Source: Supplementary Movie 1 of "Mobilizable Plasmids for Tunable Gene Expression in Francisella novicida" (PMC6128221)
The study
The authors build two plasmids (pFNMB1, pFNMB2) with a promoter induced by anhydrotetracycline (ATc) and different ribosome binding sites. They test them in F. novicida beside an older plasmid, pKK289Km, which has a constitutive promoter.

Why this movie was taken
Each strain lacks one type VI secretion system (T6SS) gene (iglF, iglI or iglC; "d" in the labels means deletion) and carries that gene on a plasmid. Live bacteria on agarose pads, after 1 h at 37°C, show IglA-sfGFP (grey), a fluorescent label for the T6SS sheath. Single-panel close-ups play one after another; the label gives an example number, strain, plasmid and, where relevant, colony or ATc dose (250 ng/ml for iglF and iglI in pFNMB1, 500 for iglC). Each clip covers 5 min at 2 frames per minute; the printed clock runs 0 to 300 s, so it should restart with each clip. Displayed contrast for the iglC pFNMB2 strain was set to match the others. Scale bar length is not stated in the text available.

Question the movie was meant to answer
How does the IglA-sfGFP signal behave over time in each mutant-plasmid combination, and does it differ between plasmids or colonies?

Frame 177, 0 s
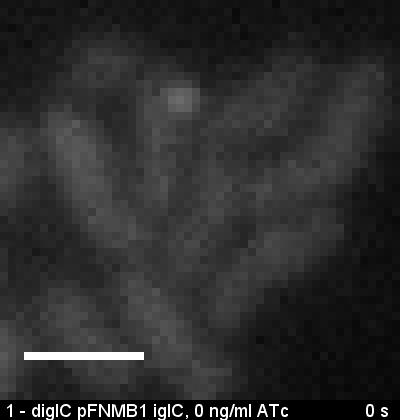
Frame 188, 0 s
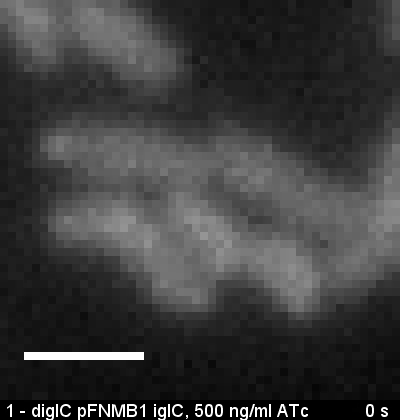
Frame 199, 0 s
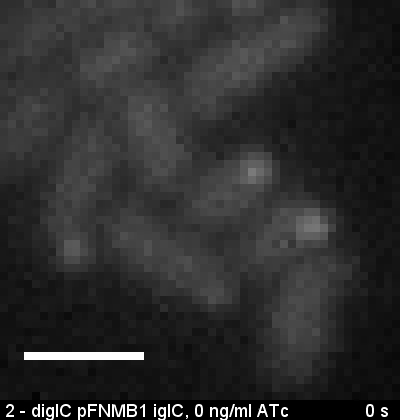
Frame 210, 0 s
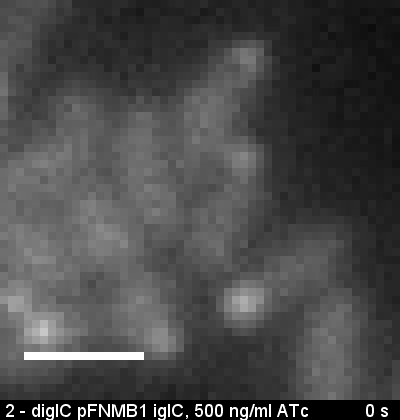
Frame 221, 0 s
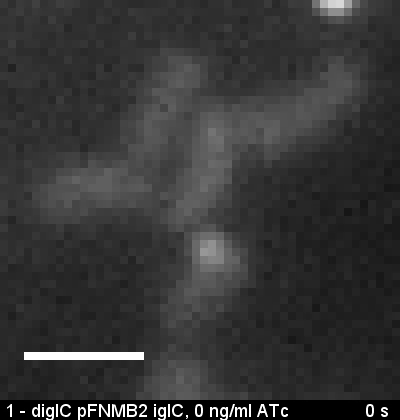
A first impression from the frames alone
Cells short of tube protein hold stable polar IglA foci that cells short of IglF or IglI do not show. Seen: without ATc, some iglC cells keep a compact IglA-sfGFP focus at one pole for the whole 5 min, with the cytoplasm still glowing. Uninduced iglF and iglI cells (frames 45-55, 67-77, 133-143, 155-165) stay diffuse. Two pFNMB1 foci end slightly brighter but never become rods. Inference: losing the tube may block a later step than losing IglF or IglI, so IglA gathers at a baseplate that cannot extend. That would order the assembly steps. Slight IglC leak or polar aggregates could look the same, and few cells are shown.

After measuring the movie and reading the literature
Sheath-protein clumps in Francisella lacking tube protein
Without inducer, Francisella cells deleted for the tube gene iglC hold stable bright spots of sheath protein (about 1,055 spots in 4,060 cells, against 5 in 2,140 matching iglF or iglI cells), but the source paper already marks these spots as aggregates and nothing in the movies tests whether they are stalled assembly sites.

The decisive tests (plasmid-free iglC mutant, baseplate marker, photobleaching, iglC/baseplate double mutant) cannot be run on these movies, so the cause of the foci is untested.

Francisella's type VI secretion system builds a contractile sheath (IglA/IglB) around a tube thought to be IglC. The first reader saw stable polar IglA-sfGFP foci in uninduced iglC-deletion cells but not in uninduced iglF or iglI deletions, and proposed baseplates that cannot extend.

What is seen is right. Seven close-up iglC foci stand at 0.54-1.45 in a cytoplasm-normalised measure; nothing in the uninduced iglF/iglI close-ups exceeds 0.36, and all seven lie at or near a pole by eye. In wide fields there are 1,055 foci in about 4,059 iglC cells against 5 in about 2,138 iglF/iglI cells. Of 1,029 tracked foci, 978 lasted every frame. The claim is strong for pFNMB2 and one pFNMB1 field, and weak for the other pFNMB1 field (3.0 per 100 cells, 21 of 33 persistent). Polarity could not be confirmed in the crowded wide fields. Some foci appear or vanish: 46 births and 19 deaths across the four fields.

The interpretation is not supported. Persistent foci of similar look occur in iglF and iglI strains carrying the older plasmid, colony 2 (501 of 540 and 219 of 229 persist), although these may overexpress the complementing gene. Without inducer, frequency differs 3.5-15-fold between two plasmids in one deletion strain, with no reporter signal from either. Vibrio cholerae mutants without a baseplate or membrane complex form polar inclusion-body-like foci (PMC7545191). Leaky IglC is less likely, since induction is associated with fewer foci, though fading and contrast resetting weaken that comparison.

Some evidence goes against plain aggregation. F. novicida lacking PdpB shows no IglA structures (PMC5481754), so foci may need the secretion complex; non-dynamic foci return when clpB is also lost. Focus number rises during imaging, and foci in one pFNMB1 field gain contrast slightly more than aggregate controls. I therefore put aggregation at about 70%, leaky IglC 13%, a stalled baseplate 10%.

The source paper already shows the pattern: Figure 4E,F marks the uninduced iglC foci with open arrowheads as GFP aggregates, while uninduced iglF and iglI panels are diffuse and unmarked; the text calls non-dynamic aggregates likely non-functional. What it leaves unsaid is the between-mutant contrast, the counts, and the excess with uninduced pFNMB2. These come from two fields per condition, probably few independent preparations.

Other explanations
1. IglA held at a polar baseplate that cannot extend (first reader): about 10%. For: 7 of 7 close-up foci at or near a pole; gene association; no IglA structures in the pdpB mutant; slow gain in contrast. Against: persistent foci in iglF/iglI colony 2; 3.5-15-fold plasmid dependence without inducer; polar foci without baseplate in V. cholerae. Untested.
2. Leaked IglC makes short, stalled or undisassembled sheaths: about 13%. For: pFNMB2, the stronger plasmid when induced, has more foci; 22 transients in all four fields. Against: no GFP detected from either plasmid at 0 ATc, though a reporter cannot exclude low leak; induction is associated with fewer, not more, foci: pFNMB2 45 to about 13 per 100, pFNMB1 3.0 and 12.8 to 0.8 and 4.0. Caveat: induced cytoplasm fades (42 to 31, 39 to 27), contrast was reset for that strain, and induced counts include real assemblies.
3. Culture state, clone or growth effect: about 5% alone, but may explain the pFNMB1/pFNMB2 gap (pFNMB2 cells look thinner and longer).
4. Display, focus or selection artefact: under 2%; survives normalisation and whole-field counts.

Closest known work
Nearest: PMC6128221 (source, opened). Same foci, marked as GFP aggregates in Fig. 4E,F. Left as new: only the counts, the explicit iglC versus iglF/iglI contrast, and the uninduced pFNMB1/pFNMB2 gap.
PMC5481754 (opened, passages): same IglA-sfGFP label. pdpB mutant has no IglA structures; iglF mutant about 1 dynamic assembly per 400 cells; iglI none in over 1,000; clpB/pdpB has non-dynamic foci. No iglC mutant in the passages read.
PMC7545191 (opened, passages): V. cholerae baseplate, membrane-complex and vgrG mutants with polar foci resembling inclusion bodies; no sheath without hcp. Focus status of the hcp mutant not clear from the passages read.
PMC4604203 (opened, passages): membrane complex, baseplate, then tube/sheath order in E. coli.
PMC5614524 (opened, passages): TssB diffuse in tssB point mutant and icmF mutant of P. mirabilis, so foci are not universal.
PMC5924787 (opened, passages): IglC as tube; IglA foci on stimulation.
PMC6657622, PMC3840085, PMC3702570, PMC9600919, PMC5511345 (opened, passages): nothing closer.

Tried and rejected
Simple DoG detector: counted diffuse isolated cells as spots (75 and 36 per 100 in uninduced iglF); replaced by ring contrast, which finds the obvious aggregates but still over-counts one iglF field at threshold 0.3. Automatic pole classifier: mostly ambiguous, and where it decided it did not favour poles in pFNMB2 (one-sided 51 and 55, two-sided 102 and 71); neighbours in crowded fields confound it, so no wide-field polar claim is made. Display scaling, bleaching and drift: checked, rejected. Contrast gain as proof of assembly: rejected because aggregate controls also gain, though pFNMB1 field 2 gains slightly more. Literature searches for an iglC-deletion IglA imaging paper and Hcp-mutant foci found no exact match.

